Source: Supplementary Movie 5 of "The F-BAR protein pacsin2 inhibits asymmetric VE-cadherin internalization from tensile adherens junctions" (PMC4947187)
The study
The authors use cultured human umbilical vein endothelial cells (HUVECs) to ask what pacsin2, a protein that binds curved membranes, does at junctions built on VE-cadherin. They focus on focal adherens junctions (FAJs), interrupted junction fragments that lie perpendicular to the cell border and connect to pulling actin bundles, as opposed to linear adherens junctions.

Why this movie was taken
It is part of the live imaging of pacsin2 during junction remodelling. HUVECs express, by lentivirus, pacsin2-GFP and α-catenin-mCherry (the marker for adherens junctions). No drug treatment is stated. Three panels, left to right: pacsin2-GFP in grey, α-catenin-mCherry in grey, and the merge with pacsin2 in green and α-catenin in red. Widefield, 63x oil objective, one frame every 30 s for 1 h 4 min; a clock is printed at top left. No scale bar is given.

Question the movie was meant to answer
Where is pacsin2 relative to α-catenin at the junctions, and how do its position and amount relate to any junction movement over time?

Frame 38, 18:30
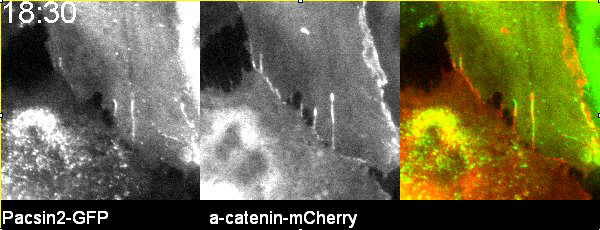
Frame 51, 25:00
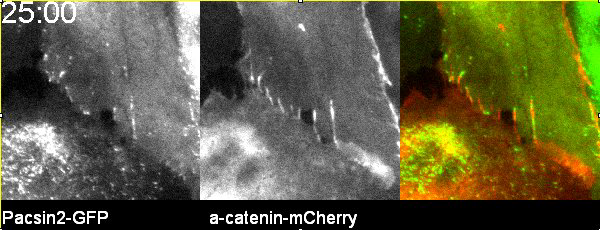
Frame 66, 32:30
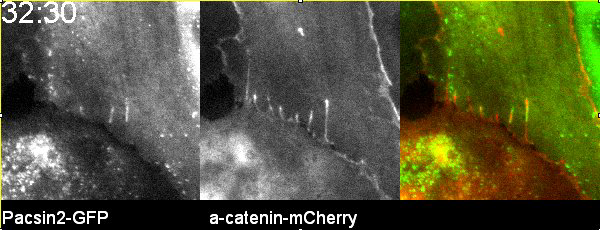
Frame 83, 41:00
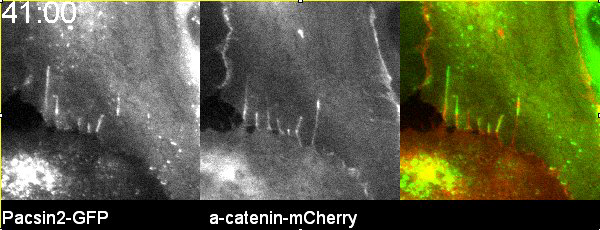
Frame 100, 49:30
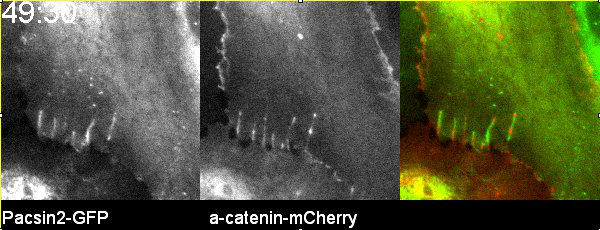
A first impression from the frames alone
A cloud of pacsin2 puncta gives way to a continuous coat on the existing FAJ within about 1.5 minutes. Seen: at frame 71 many discrete pacsin2 puncta scatter around the streak. By frame 74 a nearly continuous coat lies on it and few puncta remain close by, although α-catenin was already there. Inference: puncta may fuse with or assemble into the coat, as vesicles or short tubules delivered to the trailing end, or curved patches may coalesce past a threshold. Independent recruitment from cytosol, or a small focus change, could give the same sequence.

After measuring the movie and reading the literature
Dots clear as one junction gains coat
At one cell-cell junction, a brief burst of dots of the membrane-binding protein pacsin2 cleared as a continuous pacsin2 line filled in over about a minute and a half; whether the dots became the line cannot be told from images 30 s apart, and one junction in another movie gained such a line with very few dots nearby.

The test that the idea needs, following puncta into the junction, cannot be run here. Images are 30 s apart; the puncta pattern keeps a correlation of only 0.27 from one frame to the next, against 0.74 for a junction measured the same way.

What is seen is one event at one focal adherens junction (FAJ). It carried α-catenin with only patchy pacsin2. At frames 70-72 puncta became abundant beside it, at 73 pacsin2 formed a beaded line on it, and from 75 a smooth line. Coverage went from 0.23-0.67 at frames 66-72 to 1.00 at 75, and the longest unbroken run from 2-7 px (67-72) to 36 px. A neighbouring coated junction showed no matching step, so a whole-field focus jump is unlikely; a local height change is not excluded. The first reader's observation holds.

The cloud was a brief burst: flux beside the junction was 1215, 2951 and 1189 at frames 62-69, 70-72 and 75-80, while junction flux was 1295, 1466 and 3897. Similar-sized loss and gain invite the idea that puncta became the coat. Against this, only 1 of 3 bursts in this movie was followed by a lasting coat. In Movie 11 a coat grew from a short seed with one to five puncta nearby, and nearby flux at any moment was at most about a third of the gain. Movie 7 is mixed: puncta flux fell from 9622 to 3423 up to the frame of coat onset, in favour of the idea, then rose well above that while the coat doubled. Small reciprocal changes also occur in Movie 11 (frames 55-59) and in the main movie at 64-65. So of three scored onsets, one fits, one is ambiguous and one lacks a cloud.

Direct assembly on the junction membrane through patches remains the best account, at about 63%; a cytosolic supply is inferred. The R50D mutant gives little help: Movie 8 was viewed, not measured, and faint lines are visible.

The paper reports pacsin2 recruitment to, and loss from, existing moving FAJs, and uses this movie in Fig. 4b at 0, 10 and 50 min, missing this event. Fig. 4 is the only figure viewed; the call limit prevented opening the rest. The nearest paper opened images PACSIN2 at 6-s intervals and, in the passages read, describes no puncta cloud before a coat; such data could test the idea. What is left is a description of one ordinary recruitment event with an unproven link to puncta.

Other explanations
1. Puncta fuse with or are delivered into the coat, 17%. For: the reciprocal changes listed above in the main event, Movie 7 before onset and frames 64-65; beading at frame 73. Against: the total in the box doubles (2510 at 62-69 to 5086 at 75-80), so it is not a closed balance; 2 of 3 bursts gave no lasting coat; Movie 11's nearby flux is too small at any one time, though fast turnover is not excluded. Not testable: the puncta pattern correlates 0.27 after one 30-s step and 0.11 after two, against 0.74 and 0.53 for a streak used as positive control.
2. A common upstream cause, such as a local tension drop that makes pits or tubules nearby and then favours the FAJ, 14%. For: the burst strip does not follow four control boxes in the same cell (r -0.20 to 0.24), so the burst is local. Against: no tension reading; bursts without a coat.
3. Local focus or membrane height change, 6%. For: background beside the streak rises from 68-74 (frames 70-74) to 84-88 (75-78) and α-catenin excess rises at 73. Against: the line lasts over 8 min and the right-hand streak shows no step.

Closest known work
Nearest: PMC13404086 (opened by passages). Same: live 6-s imaging of PACSIN2 recruitment at the same kind of junction, with an electron microscopy view of curvature, ring-shaped necks and spirals at trailing ends; PACSIN2 residency 180 s. Differs: no puncta cloud before a coat in the passages read; the coat here lasted over 8 min.
PMC4947187 (source, opened): same recruitment to existing moving FAJs; puncta sequence not described in what was read.
PMC8110786 (opened by passages): pacsin2, EHD4 and MICAL-L1 form a plasma-membrane-bound tubular recycling compartment at the trailing end, and pacsin2 arrives after p120-catenin dissociates. No puncta feeding it in the passages read.
PMC9282494 (opened, but the passages returned were mainly references; abstract): pacsin2 at caveolae, one candidate identity for puncta.
PMC9700719 (abstract only): pacsin2 on low-curvature caveolae.
Left as new: a description of one puncta burst and one beaded frame before a coat, at 1 FAJ.

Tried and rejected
- Puncta tracking: could not be done. 43% of spots had a spot within 2.5 px in the next frame, against 18-21% for frames 6-10 apart; strip correlation 0.27. Some spots persist, most identities are lost.
- Flux balance as proof of transfer: rejected; the box total doubles and the display is 8-bit, contrast-scaled widefield.
- Global focus jump, repeated frames: not supported.
- Cell-wide burst: not supported by four control boxes.
- My earlier use of Movie 7 as a clear counterexample: withdrawn. Puncta did fall up to onset.
- R50D as a negative control: weak. Faint GFP lines are visible along FAJs in region 2 of Movie 8; coat and puncta were not measured there, and local thickness could give the lines.
- Movies 4 and 6 as repeats: too crowded or too low in contrast to score.
- Puncta identity: not decidable from these channels; searches returned no matching live report.

